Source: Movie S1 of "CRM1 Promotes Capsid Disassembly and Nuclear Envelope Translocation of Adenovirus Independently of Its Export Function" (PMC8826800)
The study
The authors infect human U2OS cells with adenovirus and ask which steps of the virus's route to the nucleus need a nucleus, nuclear factors or CRM1. One approach is to remove the nuclei before infection.

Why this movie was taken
It is a control for the enucleation method. U2OS cells on a dish were treated with cytochalasin B (depolymerises actin), spun upside-down at high speed to pull out nuclei, and left to recover for about 90 min in medium. The treated dish contains both enucleated cells and cells that kept their nucleus. Fluorescent antibodies were then added to the medium; the grey signal should be this antibody fluorescence. Single greyscale panel, 37 frames. Magenta and cyan arrows are drawn on the image, but their meaning is not given in the available text. No clock or scale bar is printed, and it is not stated whether the frames are time points or focal planes. No virus is mentioned for this movie.

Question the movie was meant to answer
Are cells intact after the enucleation procedure, judged by where the antibody fluorescence is found relative to the cells?

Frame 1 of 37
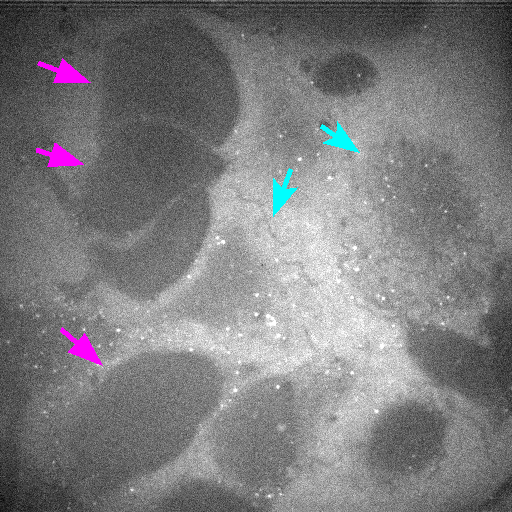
These are U2OS cells, a human osteosarcoma line, after cytochalasin B weakened their actin cortex and centrifugation pulled the nuclei out of some of them. As a nucleus leaves, it stretches a stalk of membrane that must pinch off and reseal, or the cytoplasm would be left open to the medium. The test relies on size: an IgG antibody of about 150 kDa cannot cross an intact plasma membrane, so sealed cells should stand out as dark volumes in fluorescent medium, while torn cells should fill.

Several smooth, rounded cells, including those at the magenta arrows, are evenly dark with sharp borders, so their membranes are excluding antibody. The bright strip between two abutting cells is probably medium in the cleft separating them. Near the cyan arrows, signal nearly as bright as the medium is mottled and crossed by fine dark threads. It merges with the medium without a border and surrounds soft-edged greyer patches, so the section may be grazing the tops of low, spread cells, with surface projections excluding antibody as threads. Leaky cytoplasm in which organelles exclude the antibody could look similar, and this frame alone cannot decide.

The bright puncta are probably antibody aggregates, surface-bound antibody or endocytosed material, so they do not by themselves show rupture. Without a nuclear marker, this frame cannot tell which cells lost their nuclei.

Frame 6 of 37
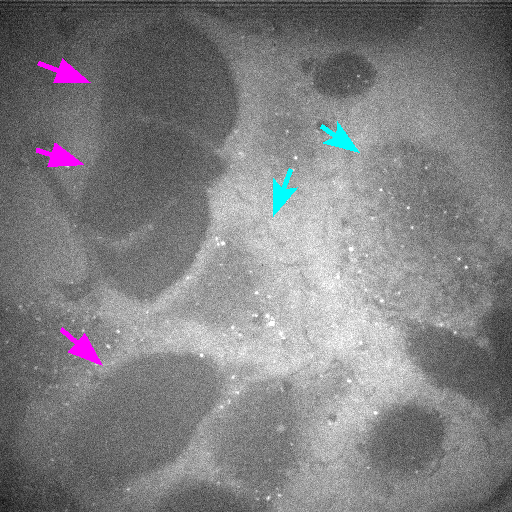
The antibody barrier is holding: the smooth cells at the magenta arrows stay evenly dark with sharp edges, and none shows the progressive filling expected if its membrane were tearing open. The mottled regions near the cyan arrows also keep nearly the same brightness, as expected for medium over low cells, although cytoplasm that had filled before the first frame would look the same. With no time or depth scale, this stability cannot be turned into a permeability rate.

The finer structures do change. Many puncta shift or come and go while the central cluster persists, and the dark threads alter in contour and contrast little by little. Loose aggregates drifting in the medium and projections waving from cell surfaces could do this while the cell outlines stay put. The shorter bright strip between the abutting cells fits slight cell movement or a small change of focus in the cleft.

The round dark body in brighter surroundings beside the lower cells could be a sealed rounded cell, or a retained nucleus in a leaky one, since IgG is too large to diffuse readily through nuclear pores. Darkness alone therefore does not prove an intact plasma membrane.

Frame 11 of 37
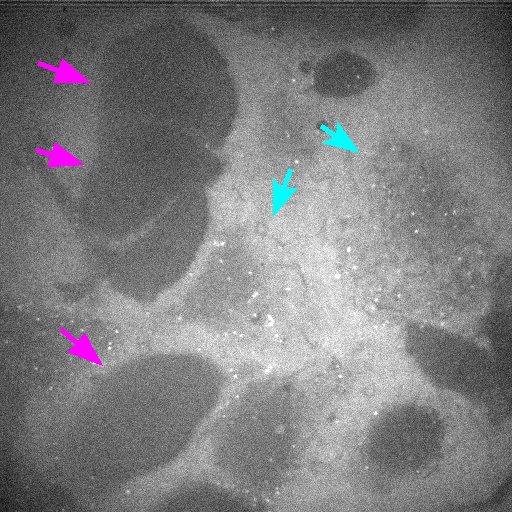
The sealed cells keep excluding antibody: the smooth cells at the magenta arrows gain no visible signal over these five frames. The intermediate-grey areas between and below the arrowed cells do not visibly fill either, so no membrane appears to open during this interval.

Because the outlines of these cells barely change while small puncta relocate, the frames are more likely time points near one focal plane than a stack through the cells. That makes continued exclusion better evidence of sealing, though the interval remains unknown. The cleft strip I called shorter is again longer and thinner, so that change was only fluctuation.

Below the cyan arrows, a hooked dark thread persists while bending slightly, so it is a real antibody-excluding structure. It is probably a thin process or fold of an intact cell reaching into medium; an organelle in antibody-filled cytoplasm could look alike but would need a leaky cell around it. Some puncta and the central cluster stay nearly fixed, probably attached to cells or debris, while others shift, with no consistent direction that would indicate transport.

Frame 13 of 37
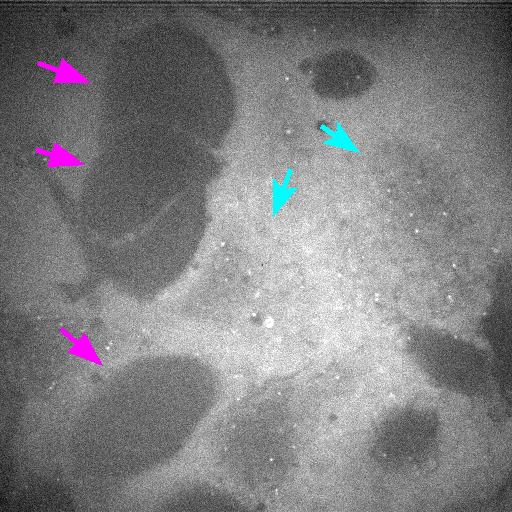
The sealed cells still keep antibody out, and they now do so at a different height. Between frames 12 and 13, the arrowed cells and the round dark body beside the lower cells narrow slightly, while many puncta and the hooked thread fade or disappear, all in one step. Cells and puncta are unlikely to change together so abruptly, so the optical section has probably moved, most likely upward to where rounded cells taper. The twelve earlier frames, in which outlines held still while puncta and threads changed gradually, remain best read as repeated views of one height.

The intermediate-grey area beside the abutting cells also shrinks, brightens and loses its border. Fresh antibody entry could do this, but a sloping, intact cell with more medium in the section fits the simultaneous change better. Near the cyan arrows, the greyer part of the right-hand patch shrinks and its mottling weakens, which favours medium above a low cell over leaky cytoplasm. The arrowed cells' dark interiors are the firmer evidence: they look sealed in both sections.

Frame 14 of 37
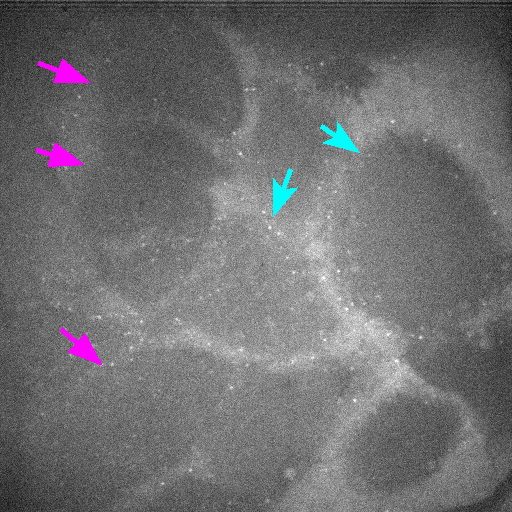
The cells at the cyan arrows clearly exclude antibody. In a single step, the bright region there resolves into broad, darker cell areas separated by bright seams, probably antibody-filled medium in the gaps between neighbours. Cells could not spread or expel antibody so abruptly all across the field, so the section has most likely dropped toward the glass, where cells have wider footprints. The earlier mottled signal was therefore probably medium above low, spread cells, and the dark threads their surface projections.

The magenta-arrowed cells are dark at both heights, so they are taller. They may have kept their nuclei while the flatter cells lost theirs: in two other cell lines, enucleated cells stood about 3–4 µm tall against 4.5–7 µm with a nucleus (PMC7500557). No marker confirms this here.

The central cell looks greyer than its right-hand neighbour, but it lies where the field is lit most strongly. Set against the local brightness of medium, its signal is about 0.6, close to the 0.5–0.6 of the other cells. Its grey is therefore mostly uneven illumination, not substantial antibody entry, although a small amount would escape notice.

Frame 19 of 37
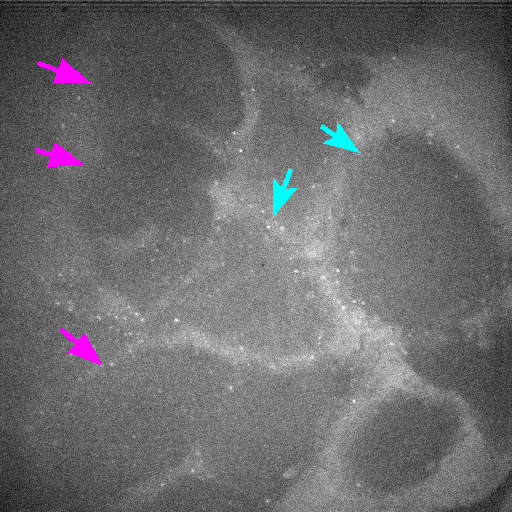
The cells on both sides of the bright seams keep excluding antibody near the glass. Over five frames, the broad cells at the cyan arrows stay darker than the gaps around them, and the seams keep their course, as expected if antibody-filled medium lies between sealed neighbours. The central cell grows no brighter, which argues against a continuing leak, and its steady grey still follows the stronger illumination there.

Many puncta stay along cell margins and shift only slightly; the pair below the lower cyan arrow persists while its spacing changes a little. They are probably antibody aggregates tethered to cell surfaces or residual matrix, or lying in endosomes, and no directed transport is visible.

With cell outlines this constant after the abrupt change while puncta jostle, these are again repeated views of one height, now a lower one. Exclusion therefore probably persists over time here too, for an unknown duration.

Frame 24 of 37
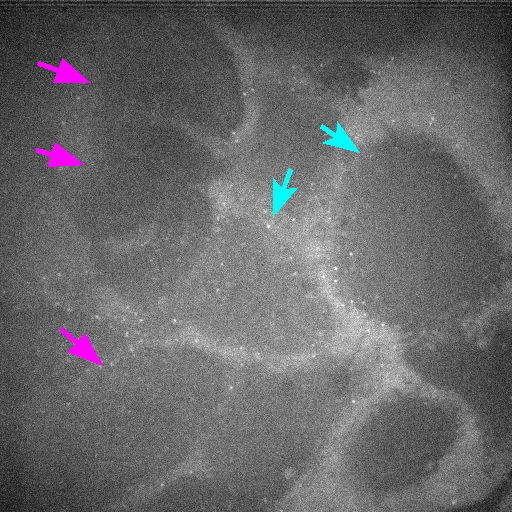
The cells are still holding antibody out, and no membrane opens over these five frames. The broad cells beside the bright seams stay darker than the gaps, the central cell keeps its intermediate grey, and no cell blebs, retracts or fills as a rupturing one might.

The puncta are the only clear movers. The two along the right-hand cell's margin keep their places, as does the left member of the pair below the lower cyan arrow, while its partner is lost from its former spot; a punctum now slightly farther away may be the same one. Such mixed, undirected behaviour suits aggregates bound to membrane or matrix alongside looser ones. Because puncta shift while cell outlines stay fixed, a time series remains the better reading.

The bright zone around the round dark body runs into the neighbouring seam without a visible border. That favours medium around a sealed, rounded cell over a nucleus in leaky cytoplasm, though it does not settle it.

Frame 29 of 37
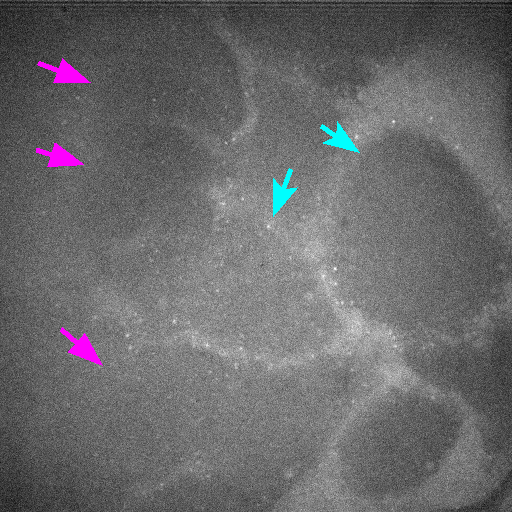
The cells remain sealed, and the section has probably dipped to their undersides and partly risen again. The dark interiors and bright seams nearly vanish in one step, leaving a dim, even field with puncta across the right-hand cell's footprint. They return stepwise along the same courses. Cells that had filled with antibody would not empty and regain the same borders.

As the seams reappear they are first narrow, then wider, as expected if spread cells crowd together at the glass and separate slightly above it. The even signal probably combines antibody on glass or in the thin layer beneath cells with blur from above. At the central cell it is as bright as that cell's interior in the sections above, so background of this kind can account for the interior signal without antibody entry, though a small amount is not excluded.

The paired puncta on the right-hand cell's margin and the punctum at the lower cyan arrow return to their places, supporting attachment. This stepwise rise differs from the two earlier stretches of near-identical views, so those still show exclusion lasting over time at two heights.

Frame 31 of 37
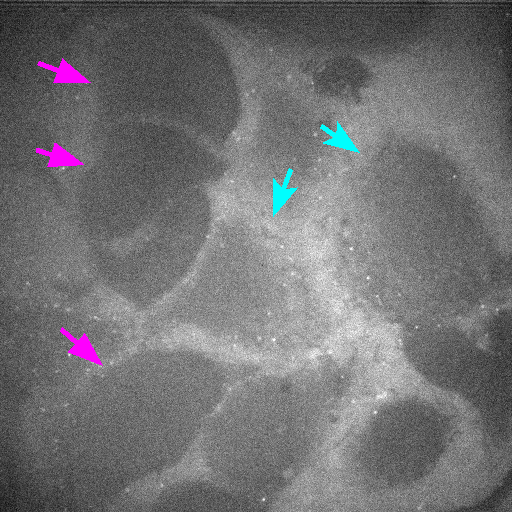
The cells still exclude antibody, and this stepwise rise of the section away from the glass shows how differently they are shaped. The upper two magenta-arrowed cells regain dark interiors with crisp borders, and a bright seam opens between the lower magenta-arrowed cell and its neighbour, so these cells probably have steep sides and considerable height. The cells at the cyan arrows instead lose footprint behind blurred edges, as low cells with sloping flanks would when more medium enters the section above them. That fits flattened, enucleated cells beside taller, nucleated ones, but without a nuclear marker it remains a guess.

Fine dark specks now appear in the bright area beside the right-hand cell. They may be surface projections reaching into medium. Most puncta are replaced by others elsewhere, more likely aggregates at different heights than fast transport. The central cell looks greyer than its magenta-arrowed neighbours, but relative to the local brightness of medium its middle is nearly as dark as theirs, so the frame gives no sign of antibody entry there beyond what uneven illumination explains.

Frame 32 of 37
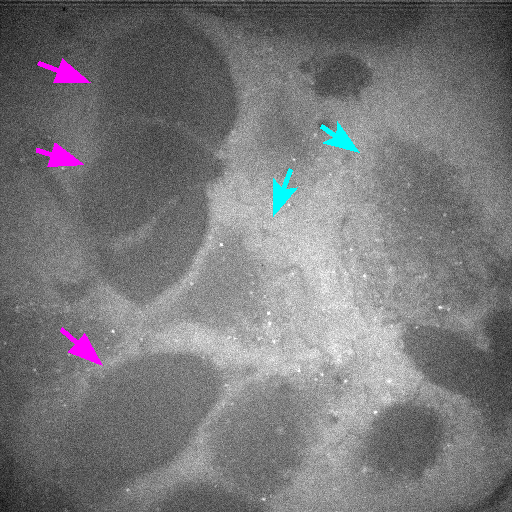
The sealed cells still exclude antibody, and the section now seems to be leaving the flat cells through their sloping upper surfaces. Below the lower cyan arrow, the central cell's dark area shrinks to its side nearest the magenta-arrowed cells, and the right-hand cell's lower part gives way to bright, mottled signal with fine dark threads. Sudden rupture could brighten these cells, but the magenta-arrowed cells sharpen and the lower round dark body narrows in the same step, which fits a rise in focus better.

This links the two earlier views: the field now closely matches the opening twelve frames, and the early mottling reappears where sealed cell had been visible nearer the glass. It is probably medium over the cell tops, with ruffles, filopodia or retraction fibres excluding antibody as threads. Cytochalasin recovery could leave such a rough surface, though that is a guess.

The central and right-hand cells both brighten toward their vanishing edges, so the grey they gain in this step probably reflects overlying medium rather than antibody entry.

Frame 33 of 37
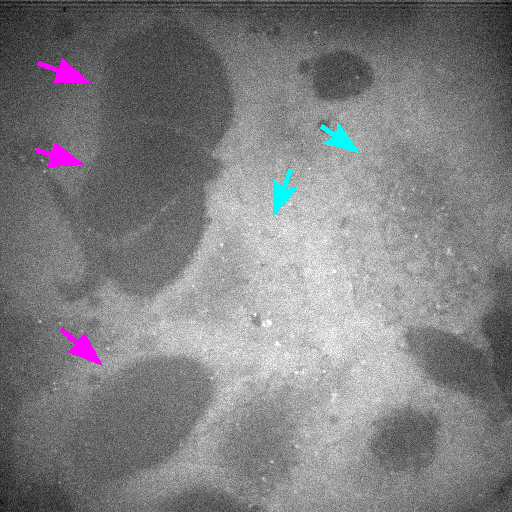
The low cells are passing out of the section by height, with no sign that they are filling with antibody. The central cell below the lower cyan arrow has almost merged into the bright medium, and the right-hand cell keeps only a mottled, faintly darker patch. The taller magenta-arrowed cells stay evenly dark and taper slightly. The unarrowed cell between the lowest of them and the round dark body shrinks behind blurred edges, so it is probably intermediate in height. Sudden leakage would be unlikely to spread from cell to cell in this order.

The cleft between the abutting cells thins even as their outer sides draw in, so these neighbours probably press together higher up. Beside them, a curved dark strand becomes clearer, perhaps a ruffle or retraction process that excludes antibody.

A bright cluster beside a small dark spot appears over the central cell, probably aggregate and membrane debris or a bleb on its upper surface. It could be the persistent central cluster of the early frames, which would place those frames near this height.

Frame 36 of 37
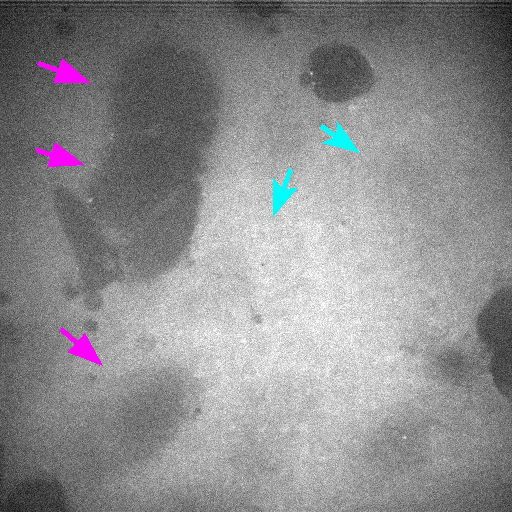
The section is now probably passing through the tops of the taller cells, which still exclude antibody. The lowest magenta-arrowed cell narrows and greys from its edges inward over three steps. A leaking cell should fill without its outline shrinking, so this suggests a domed top blurring into medium. The round dark body beside the lower cells fades similarly, while the upper two magenta-arrowed cells and their neighbour narrow but stay dark, so the arrowed cells differ in height. The central and right-hand cells have nearly vanished into bright medium, consistent with their being low.

The dark strand beside the abutting cells widens into a wedge with small round bodies near its tip. My ruffle reading now looks too slight: it is more likely a raised lobe or cell fragment with sealed blebs. Over the central cell, the bright cluster disappears but the dark spot remains, with a fine tail, perhaps a stalked bleb. Whether it is a remnant of nuclear extrusion cannot be told.

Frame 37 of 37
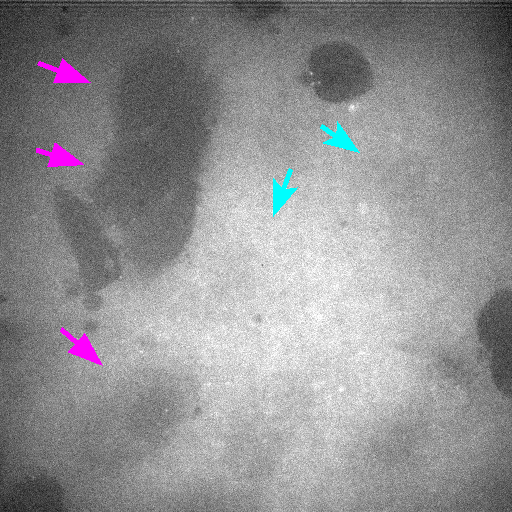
The tallest cells still exclude antibody as the section probably climbs higher through them, without yet reaching their tops. The lowest magenta-arrowed cell is now only a faint shadow. The upper group draws in behind softer edges and its cleft line disappears, yet its core stays dark, as expected for a sealed dome rather than a filling cell. The round body above the cyan arrows and the one at the right margin stay dark and sharp-edged, so they are probably tall, rounded cells or loosely attached fragments sealed by their own membranes. The wedge broadens and keeps its blebs, supporting a raised lobe or fragment. The spot over the central cell loses its tail, leaving the stalk uncertain.

This ordered disappearance shows that the closing frames are a focal climb, whereas the two long stretches of near-identical views before it were probably repeated looks at single heights. Together, the sections support intact plasma membranes in both low and tall cells, and the repeats show no progressive filling. They cannot rule out slight antibody entry or leaks to smaller molecules, or show which cells lack nuclei.

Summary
The plasma membrane decides whether these U2OS cells survive enucleation as sealed compartments. Antibody of about 150 kDa should remain in the medium around a sealed cell but fill one that failed to reseal. Frame number is the only clock, and the movie apparently joins repeated views at fixed heights to a focal climb. In frames 1–12, at one height, the magenta-arrowed cells exclude antibody, while areas at the cyan arrows are bright and mottled. Frame 13 lies slightly higher. In frames 14–25 the section sits nearer the glass, where broad, darker cells appear at the cyan arrows, separated by bright medium, and stay dark. Frame 26 drops to the undersides, and the section then rises step by step to frame 37. The view of frames 14–25 returns around frame 30 and the mottling around frame 32; the low cells have merged into medium by about frame 34, while the tallest stay dark. The early bright areas were therefore probably medium above low cells. No cell visibly ruptures or progressively fills.

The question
The movie answers it largely, but not completely. Every cell that can be judged near the glass excludes antibody: in frames 14–25 all have similar interiors, about 0.5–0.6 of the local medium brightness, and none brightens. The central cell looks greyer mainly because the illumination is strongest there. The remaining signal is similar to that seen beneath the cells in frame 26, so it is probably background and blur. Frames 31–37 show the low cells disappearing in order of height, which fits intact, sloping cells rather than leakage. Whether the enucleated cells in particular are intact is less certain. The low cells are plausible candidates, but no nuclear marker identifies them. No deliberately ruptured cell shows what antibody filling would look like, so slight entry remains possible. Leaks to smaller molecules are not tested, and the time covered by the repeated views is unknown.

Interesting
1. Cell height differs strikingly: in the climb that starts at frame 26, the cells at the cyan arrows have gone by about frame 34, whereas the upper magenta-arrowed cells persist to frame 37, beyond the last section. Losing the nucleus may flatten a cell: in two other lines, enucleated cells stood about 3–4 µm tall against 4.5–7 µm with a nucleus (PMC7500557). Spreading or incomplete recovery could also do so. The height difference is fairly certain, its cause is not. Hoechst and a membrane dye in calibrated confocal stacks would test it.

2. The low cells' upper surfaces probably carry fine projections, seen as antibody-excluding threads in frames 1–12 and 32, which change shape gradually from frame to frame. They could be ruffles or retraction fibres formed as actin recovers. Confidence is moderate that they are surface structures, low for the mechanism. Membrane and actin labels during cytochalasin washout, with untreated controls, could separate these.

3. The round body above the cyan arrows is small and irregular near the glass (frame 24) but larger and rounder higher up (frame 37), suggesting weak attachment. It might be a resealed karyoplast (an expelled nucleus with a little cytoplasm), a cell fragment or a rounded cell; this is speculative. DNA, membrane and viability dyes would distinguish them.

